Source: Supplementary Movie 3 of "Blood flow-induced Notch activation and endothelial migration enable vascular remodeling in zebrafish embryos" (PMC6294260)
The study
The authors image blood vessels in the trunk of living zebrafish embryos, where intersegmental vessels (ISVs) that all start as arterial are remodelled into a network of arteries and veins. They ask how the fate of each vessel is set, how the type of endothelial cell (EC) lining it is established, and what blood flow and Notch signalling do in this.

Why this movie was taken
It is a cell-tracing time-lapse in an embryo with no perturbation stated. All ECs carry a nuclear mCherry marker (label kdrl:nlsCherry; the legend writes kdl:H2B-Cherry), shown in inverted grey, so nuclei are dark on a pale background. Cyan circles mark traced nuclei, described as venous ECs. Single panel; the paper's embryo images are lateral with anterior to the left, presumably also here. Embryos were mounted in medium with MS222 at 28.5 °C. The printed clock runs from 30.0 to 67.0 hours post fertilisation over 75 frames, so about 30 min per frame. Scale bar length is not stated.

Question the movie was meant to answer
What do the traced endothelial cell and any descendants do over this period, in position and in number?

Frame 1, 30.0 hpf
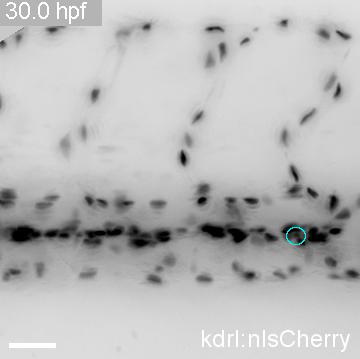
The trunk vasculature is near the end of its first building phase, with all intersegmental vessels (ISVs) still expected to be arterial. The kdrl-driven mCherry marks endothelial nuclei only, so vessel walls must be inferred from chains of nuclei. A row along the aortic roof gives rise to obliquely rising ISVs, whose spaced, elongated nuclei lead up to cells at the dorsal edge, where the dorsal longitudinal anastomotic vessel forms. Below, a crowded band combines the aortic floor with the roof of the posterior cardinal vein, and a sparser ventral row marks the vein's floor.

From other work, a second wave of sprouts leaves the vein from roughly this stage, driven largely by Vegfc–Flt4 signalling. Some connect to ISVs, which can then lose their aortic link and become veins; others contribute lymphatic precursors. A converted vessel could be lined by its original arterial cells, by incoming venous cells, or by both, and following one nucleus tests this directly.

The single traced cell, identified by the authors as venous, lies in the crowded band near the base of an ISV, probably in the vein's dorsal wall. It has not visibly entered that ISV. Flow, Notch activity and lumens are not reported here.

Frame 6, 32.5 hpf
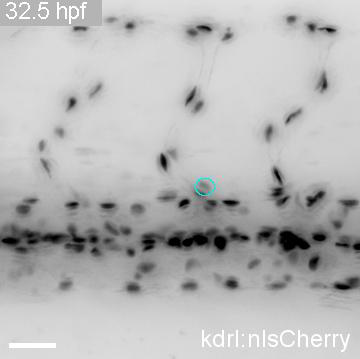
The traced cell has left the vein and is migrating dorsally as part of what is probably a secondary sprout. Its nucleus rises from the crowded band in the first half hour, crosses the level of the aorta, presumably along its flank, and by 31.5 hpf reaches the aortic roof, then moves just above it. Even allowing for drift of the whole trunk, the cell also travels toward the next ISV, probably the anterior one, rather than entering the ISV above its starting point. It is now close to that vessel's base but not visibly within it. Only one nucleus is traced, so there is no division so far.

A second, elongated nucleus also appears to climb from the band toward the same base, so the sprout may contain more than one cell. Vegfc–Flt4 signalling probably drives this exit, though it is not shown here. In the target ISV, resident nuclei shift along the vessel and one reaches the dorsal vessel, so the arterial lining is itself mobile before any visible venous entry.

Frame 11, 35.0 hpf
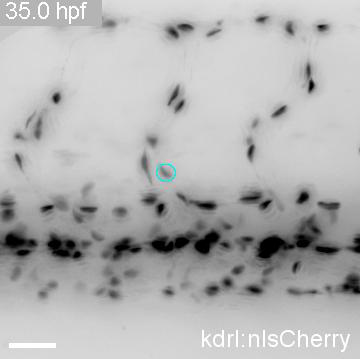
The traced venous cell closes on its target ISV, a position from which it could join the vessel, though joining is not yet shown. Measured against the ISV's own nuclei, which discounts trunk drift, it has moved toward the vessel and farther above the aortic roof, and now lies beside the lowest resident nucleus. Progress is uneven: the marked position drops back to the aortic roof at 33.5 hpf, then is high again by 34.0. That could be a brief retraction, or a tracking ambiguity where it overlaps the trailing elongated nucleus. This trailing cell stays near the aortic roof, tilted toward the ISV base, consistent with a follower in the same sprout. There is still one traced nucleus and no division.

The lowest resident nucleus lengthens toward the base by 35.0 hpf. The one above it shifts dorsally by about 33.5–34.0, while the venous cell is still some way off, then eases back by 35.0. Contact with the arriving cell is therefore not needed for that early movement. In other work, cells of ISVs that will become veins already move dorsally before any secondary sprout connects (PMC6737902). In the next segment anteriorly, another nucleus rises above the aortic roof, probably a second secondary sprout.

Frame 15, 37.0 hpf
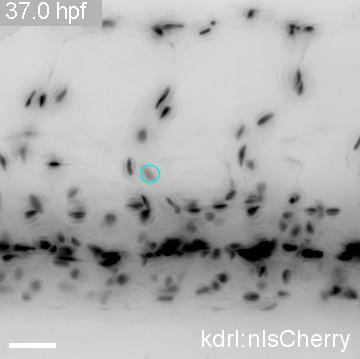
The traced venous cell has paused beside its target ISV. After allowing for trunk drift, it stays about as far from the lowest resident nucleus as at 35.0 hpf. It slips back slightly at 36.5 but regains its place by 37.0, and it has not divided. It could be probing the vessel wall before joining, but a future outside the ISV, as a parachordal lymphatic precursor, also remains possible. The follower is still tilted at the aortic roof.

The resident lining changes more. The lowest ISV nucleus stretches into a thin strand toward the aorta by 35.5, and at 36.0 a compact nucleus remains above and another lies at the base. This may be a division, or two overlapping nuclei pulling apart; no mitotic figure settles it.

Other sprouts advance too. In the next anterior segment, a nucleus reaches roughly the horizontal myoseptum with a fine horizontal process, as parachordal precursors do in other work. Posteriorly, another cell rises off the aortic roof behind a thin dorsal process.

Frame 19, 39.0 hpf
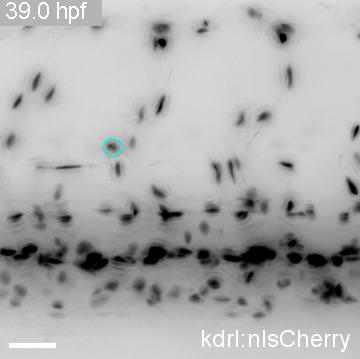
The traced venous cell ends its pause and climbs along its target ISV. It slips ventrally at 37.5 hpf, then within half an hour moves onto the lowest resident nucleus, and by 39.0 sits above it and slightly anterior, well beyond what trunk drift explains. It now lies dorsal to the neighbouring sprout cell that stretches horizontally, probably along the myoseptum. That does not yet exclude a parachordal fate, because the neighbour is sharply resolved while the traced nucleus is softer, so the two may lie at different depths or on opposite sides of the trunk. Overlap of nuclei likewise cannot show incorporation into the wall. Its nucleus is now more compact and darker, perhaps rounding before mitosis or merely reoriented; it has not divided.

Resident cells ahead are also on the move: one nucleus stretches dorsally and reaches the anastomotic vessel, while lower down one gives way to two at 38.5, through division or separation of overlapping cells. These departures may make room for venous cells below. At the aortic roof, the follower's position holds two nuclei at 38.0, the upper one lifting clear. In the next posterior segment, the sprout cell noted earlier elongates alongside its own ISV, so venous cells seem to approach several vessels at once.

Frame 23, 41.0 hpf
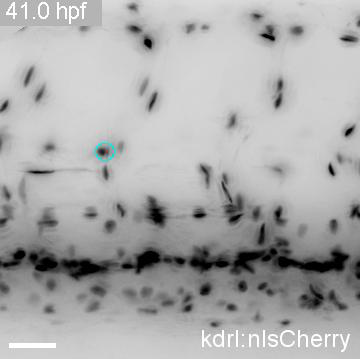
The traced venous cell pauses again, now apparently in line with its target ISV. Allowing for trunk drift, it gains no height and shifts slightly posteriorly to sit above the lowest resident nucleus, which fits settling into the vessel wall but does not prove it. Its nucleus stays compact yet undivided, so the suggested rounding before mitosis has not led to division.

The resident lining ahead keeps thinning. By 39.5 hpf a fainter nucleus has passed its darker neighbour dorsally, widening the gap above the traced cell. In the next ISV posteriorly, one nucleus climbs to join another below the dorsal vessel while a lower one stretches toward the aorta, so residents move both ways.

Further back, an elongated nucleus emerges dorsally from the aorta–vein band between 40.0 and 40.5, probably a new venous sprout. Anteriorly, the sharp horizontal cell's nucleus slides farther from the target ISV, leaving a fine process pointing back toward it, consistent with migration along the myoseptum. Dorsal to it, a blurred nucleus appears by 40.0 at the traced cell's own height, while one that hung above the aortic roof is gone. There are probably two myoseptal rows, one on each side of the trunk, and the traced cell sits level with the blurred one.

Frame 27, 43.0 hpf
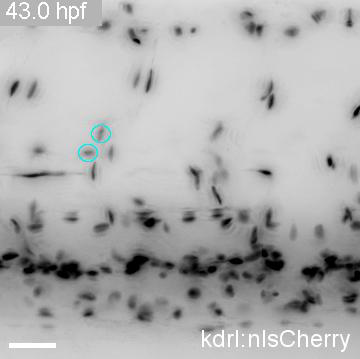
The traced venous cell has probably divided, giving the movie its first descendants. One fading, blurred nucleus is traced at 42.0 hpf and two pale nuclei at 42.5. Mitosis would fit within that half hour, though no mitotic figure is caught. The nucleus had been compact since about 39.0, too long for mitosis alone, so that shape was at most an early hint.

The daughters already differ. Allowing for trunk drift, one stays near the mother's position with a horizontal nucleus, while the other climbs dorsally and elongates along the ISV's slope, into the gap left by departing residents. Division with spreading would let one venous cell line more of the vessel.

Above them, the darker resident nucleus draws level with its fainter neighbour; the fainter one could instead belong to the opposite-side ISV, which would weaken the earlier "passing" interpretation. Posteriorly, a faint nucleus leaves the aortic roof and climbs beside its ISV by 42.0, while farther back a horizontal nucleus with a fine process sharpens near the myoseptum, probably another parachordal precursor.

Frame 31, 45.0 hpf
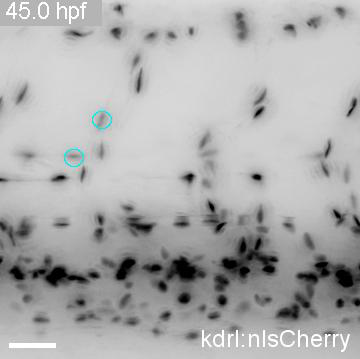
The traced venous cell's two daughters are separating, with no further division. After allowing for trunk drift, the upper daughter climbs dorsally along the ISV slope, mostly by 44.0 hpf, passing into the gap left by residents. This favours a contribution to the vessel wall. The lower daughter stays horizontal and edges anteriorly, away from the ISV line, level with the blurred myoseptal nucleus farther anterior, so a parachordal fate remains open for it. Sister cells of one venous founder could thus take different routes, one up the vessel and one along the myoseptum.

The sharp horizontal cell anteriorly becomes two in-line nuclei by 43.5, probably by division, and they spread apart along the myoseptum. Posteriorly, a compact nucleus at 43.5 is replaced by two elongated ones by 44.0, again fitting mitosis. Dorsal to the daughters, the fainter resident nucleus moves ahead of its darker neighbour. Farther back, a second elongated nucleus rises from the aorta–vein band at 45.0, probably adding to a venous sprout.

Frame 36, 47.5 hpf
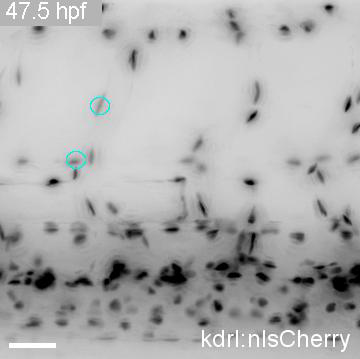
The traced daughters are still two, and the upper one keeps extending venous coverage of the target ISV. Against trunk drift it climbs dorsally, most clearly up to 46.5 hpf, its slender nucleus aligned with the vessel slope. The lower daughter reverses its anterior shift: its nucleus turns compact and dark from 45.5 to 47.0, then pale and flat, without dividing, and moves back toward the ISV line above the lowest resident nucleus. This weakens the parachordal fate I left open for it.

At the ISV base, an elongated nucleus leaves the aortic roof mainly between 46.5 and 47.0 and tilts toward the ISV's lowest nucleus. It has sat there since the lowest resident gave way to two nuclei near 36.0, so it is probably a resident cell. The sprout's follower is more likely the rounder nucleus just behind it, which hovers above the aortic roof and hardly moves. Dorsally, two resident nuclei become one visible by 47.5, through overlap or entry into the anastomotic vessel.

Posteriorly, a myoseptal cell hooks ventrally at 46.0, and its strand reaches the aortic roof by 47.5. This could be a stretched nucleus, a separating daughter or another cell squeezing upward. Nearby, a vein-derived sprout nucleus climbs to just below the aortic roof.

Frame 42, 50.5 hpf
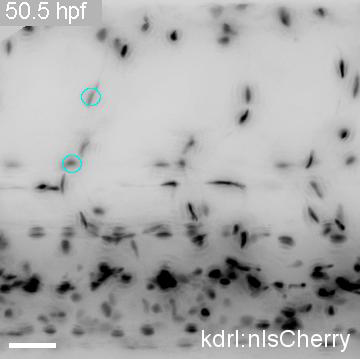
The traced daughters remain two, and the upper one probably extends venous lining further: against trunk drift it climbs until 48.5 hpf, then holds, slender and aligned with the ISV. The lower daughter stays near the myoseptal level and shows no further division. It overlaps a neighbouring nucleus at 49.0–49.5, and its mark is farther anterior at 50.0 as that neighbour emerges higher. The neighbour probably is the lower of the two nuclei seen when a resident was replaced at 38.5, which has stayed beside the traced cells since. The overlap leaves some room for confused identities. The resident above resumes climbing from 49.5, keeping space open.

The basal nucleus that rose at 47.0 slips back to the aortic roof, so its excursion was transient. The presumed follower behind it holds just above the roof.

Posteriorly, a sprout nucleus stretches from above the aorta to the myoseptal cell by 48.5. By 49.0 only one elongated horizontal nucleus is seen, which then shifts anteriorly, consistent with a parachordal precursor joining or overlapping another. The next strand anteriorly loses its upper link by 49.5 and then disappears, favouring retraction or separation over a climbing cell.

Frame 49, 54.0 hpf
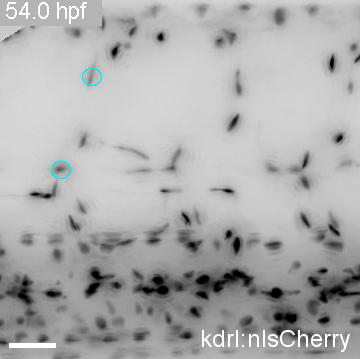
The upper traced daughter advances in a burst, probably carrying the venous lining closer to the dorsal vessel. It holds position until 53.0 hpf, then climbs sharply by 53.5, closing much of the gap to the dark resident nucleus above, which stays put. Its slender nucleus remains aligned with the ISV. The lower daughter only drifts with the trunk, so its forward position since 50.0 is stable, and neither daughter has divided. The untraced nucleus between them also creeps dorsally. It is probably the resident cell that has accompanied the clone since 38.5, so an original lining cell may lie between the two venous daughters.

Posteriorly, one of the paired myoseptal nuclei turns upright at 52.0 and is missing from the row by 52.5, when an oblique nucleus appears above it. That nucleus stretches toward the target ISV, with a fine process nearly reaching it by 54.0. A parachordal precursor probably left the myoseptum, though division of a neighbouring cell is possible. The remaining long nucleus resolves into two by 53.5, fitting division. At the ISV base, the resident nucleus stays near the aortic roof, while the presumed follower shifts toward the vessel and elongates along its line from 52.5, as if preparing to climb.

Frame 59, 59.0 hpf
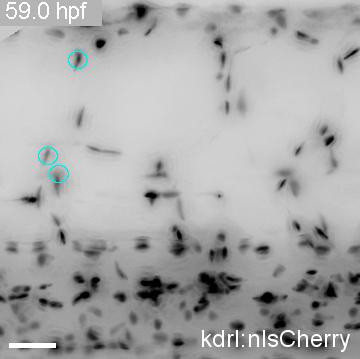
The traced clone reaches three marked cells, probably because the lower daughter divides. One nucleus is marked at 56.5 hpf and two side by side at 57.0; no mitotic figure is caught. A newcomer complicates the reading: between 54.5 and 55.0 the presumed follower climbs quickly from the ISV base to the lower daughter's flank, so the vessel probably gains cells by further arrivals too. Two nuclei there become three by 57.5, so one cell divided, but which one is uncertain. By 59.0 one marked nucleus has climbed and aligned with the vessel slope, its partner stays lower, and a third lies just below. The upper daughter climbs until about 57.5, then holds close to the dark resident below the dorsal vessel. The probable resident nucleus between them also climbs.

The parachordal cell reaches this ISV's flank by about 55.0 but stays outside, and is edging away by 59.0.

Posteriorly, another myoseptal cell leaves by 55.0, stretches dorsally and reaches its ISV by 56.0, probably using the vessel as a track. Two nuclei in that ISV become a chain of at least three, suggesting division. The rear myoseptal nucleus slides anteriorly toward its neighbour, trailing a thread.

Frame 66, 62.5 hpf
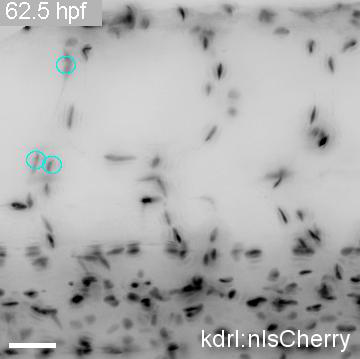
The traced clone stays at three cells and mostly settles rather than climbing. Relative to trunk drift, the uppermost cell and the anterior granddaughter hold position. The other granddaughter rises level with its sister, mainly between 62.0 and 62.5 hpf, leaving the untraced nucleus below it. The uppermost nucleus turns abruptly pale at 62.5, as the founder did before its probable division, though a change of focus could do the same. The dark resident slips ventrally beside it from 61.0, so space above is not simply opening.

The parachordal cell backs away from the target ISV toward the next one posteriorly, so the earlier contact looks transient rather than a step toward joining.

Behind it, the horizontal partner in the myoseptal pair turns ventrally at 60.0, and a pale upright nucleus lies below the row at 61.0, then disappears. This may be ventral departure; in other work, parachordal precursors descend along arterial ISVs to build the thoracic duct from about this stage. Farther posteriorly, one ISV's lowest nucleus moves ventrally, spreading its chain.

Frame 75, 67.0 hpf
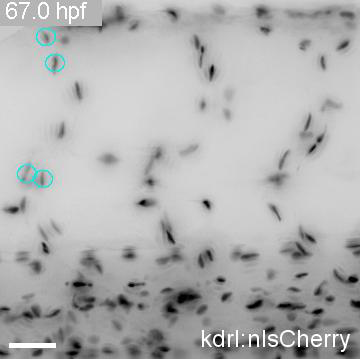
The traced clone has grown to four cells, so one venous founder now probably supplies several cells along the ISV. The uppermost cell probably divided: two nuclei are marked at 63.0 hpf. The paling at 62.5 therefore likely preceded mitosis. The leading sister climbs close to the dorsal vessel by 64.5. The other first moves ventrally, to 63.5, then climbs back, most sharply between 65.0 and 65.5. The dark resident slides ventrally and ends below both, so arterial and venous cells may be intermixing, unless it lies in the opposite-side ISV. In the lower pair, the anterior mark drops at 63.0 and then holds, while the posterior one sinks slowly; identities among neighbouring nuclei remain uncertain. The untraced nucleus below them, probably the former follower, stretches and slides back toward the ISV base by 67.0, so its arrival did not last.

Posteriorly, a pale nucleus above the aorta stretches along a curved process at 65.0, and a compact nucleus occupies the myoseptal level by 65.5. A probable parachordal precursor has thus extended a process first, then pulled its nucleus through. In the hindmost ISV, one dark nucleus becomes two in line by 67.0, probably by division.

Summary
A trunk vein can release endothelial cells that migrate onto a neighbouring intersegmental vessel (ISV) and multiply there. At 30.0 hpf the traced venous cell lies in the aorta–vein band. It leaves dorsally, passes the aortic roof by about 31.5, and reaches its target ISV by 35.0–37.0. After pausing, it climbs past the lowest resident nucleus by 39.0. Probable divisions follow at 42.0–42.5, 56.5–57.0 and about 62.5–63.0, giving one, two, three, then four marked nuclei. The upper daughter climbs in bursts, notably at 53.0–53.5, while the lower stays near the myoseptal level. By 67.0 the upper pair lies near the dorsal anastomotic vessel and the lower pair remains far below. Resident nuclei also move, with some already climbing before the venous cell arrives. A probable follower from the same sprout climbs to the lower daughter at 54.5–55.0, but slides back toward the ISV base after 63.0. Other probable venous sprouts and parachordal precursors work in parallel. In other work, Vegfc–Flt4 drives such sprouting; flow, Notch and lumens are not visible here.

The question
One venous cell moves from the vein onto an ISV, climbs it, and leaves four descendants, two near its top and two about midway. The movie answers clearly on the marked positions and final number: 30.0 (one, in the band), 37.0 (one, beside the ISV), 45.0 and 54.0 (two, separating), 59.0 (three) and 67.0 (four). Lineage is only partly secure, because no mitotic figure is caught and marks overlap neighbouring nuclei at 49.0–49.5 and, beside the follower, at 55.0–63.0. The authors' legend calls the vessel a venous ISV, but nuclei alone cannot prove incorporation into the wall, nor that the ISV became a vein. One lineage supports venous cells helping to line an ISV, but not how commonly they do.

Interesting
First, the clone splits: at 67.0 untraced nuclei lie between its upper and lower pairs. One is probably a resident, followed from 38.5 with only a brief overlap at 49.0–49.5. Venous cells may thus intermix with original lining cells rather than advance as a block. The gap is clear; shared wall is uncertain, since nuclei could belong to the opposite-side ISV. Photoconverting the founder in embryos with labelled junctions would test this.

Second, a resident nucleus shifts dorsally by 33.5–34.0, before the founder touches the ISV, and others leave upward from 38.0, yet a dark resident slips ventrally from 61.0. In other work, residents of future venous ISVs move dorsally before a sprout connects, a bias altered by changing Notch signalling, and cells later polarise against flow (PMC6737902). In another movie of this study, an arterial-marked cell in a venous ISV climbs into the dorsal vessel. Residents here may therefore leave on their own account rather than be pushed. I am moderately sure of the movements, but not of their cause. Ablating the sprout, or stopping flow, would show whether residents move without either.

Third, a probable parachordal precursor reaches the target ISV's flank around 55.0, then backs away from 59.0 to 62.5. In other work, lymphatic cells need arterial ISVs and their mural cells to migrate (PMC9042226), so a vessel turning venous may be a poor track. Identity is a guess from position and shape; a lymphatic reporter (prox1a or lyve1b) with arterial and venous labels could test it.

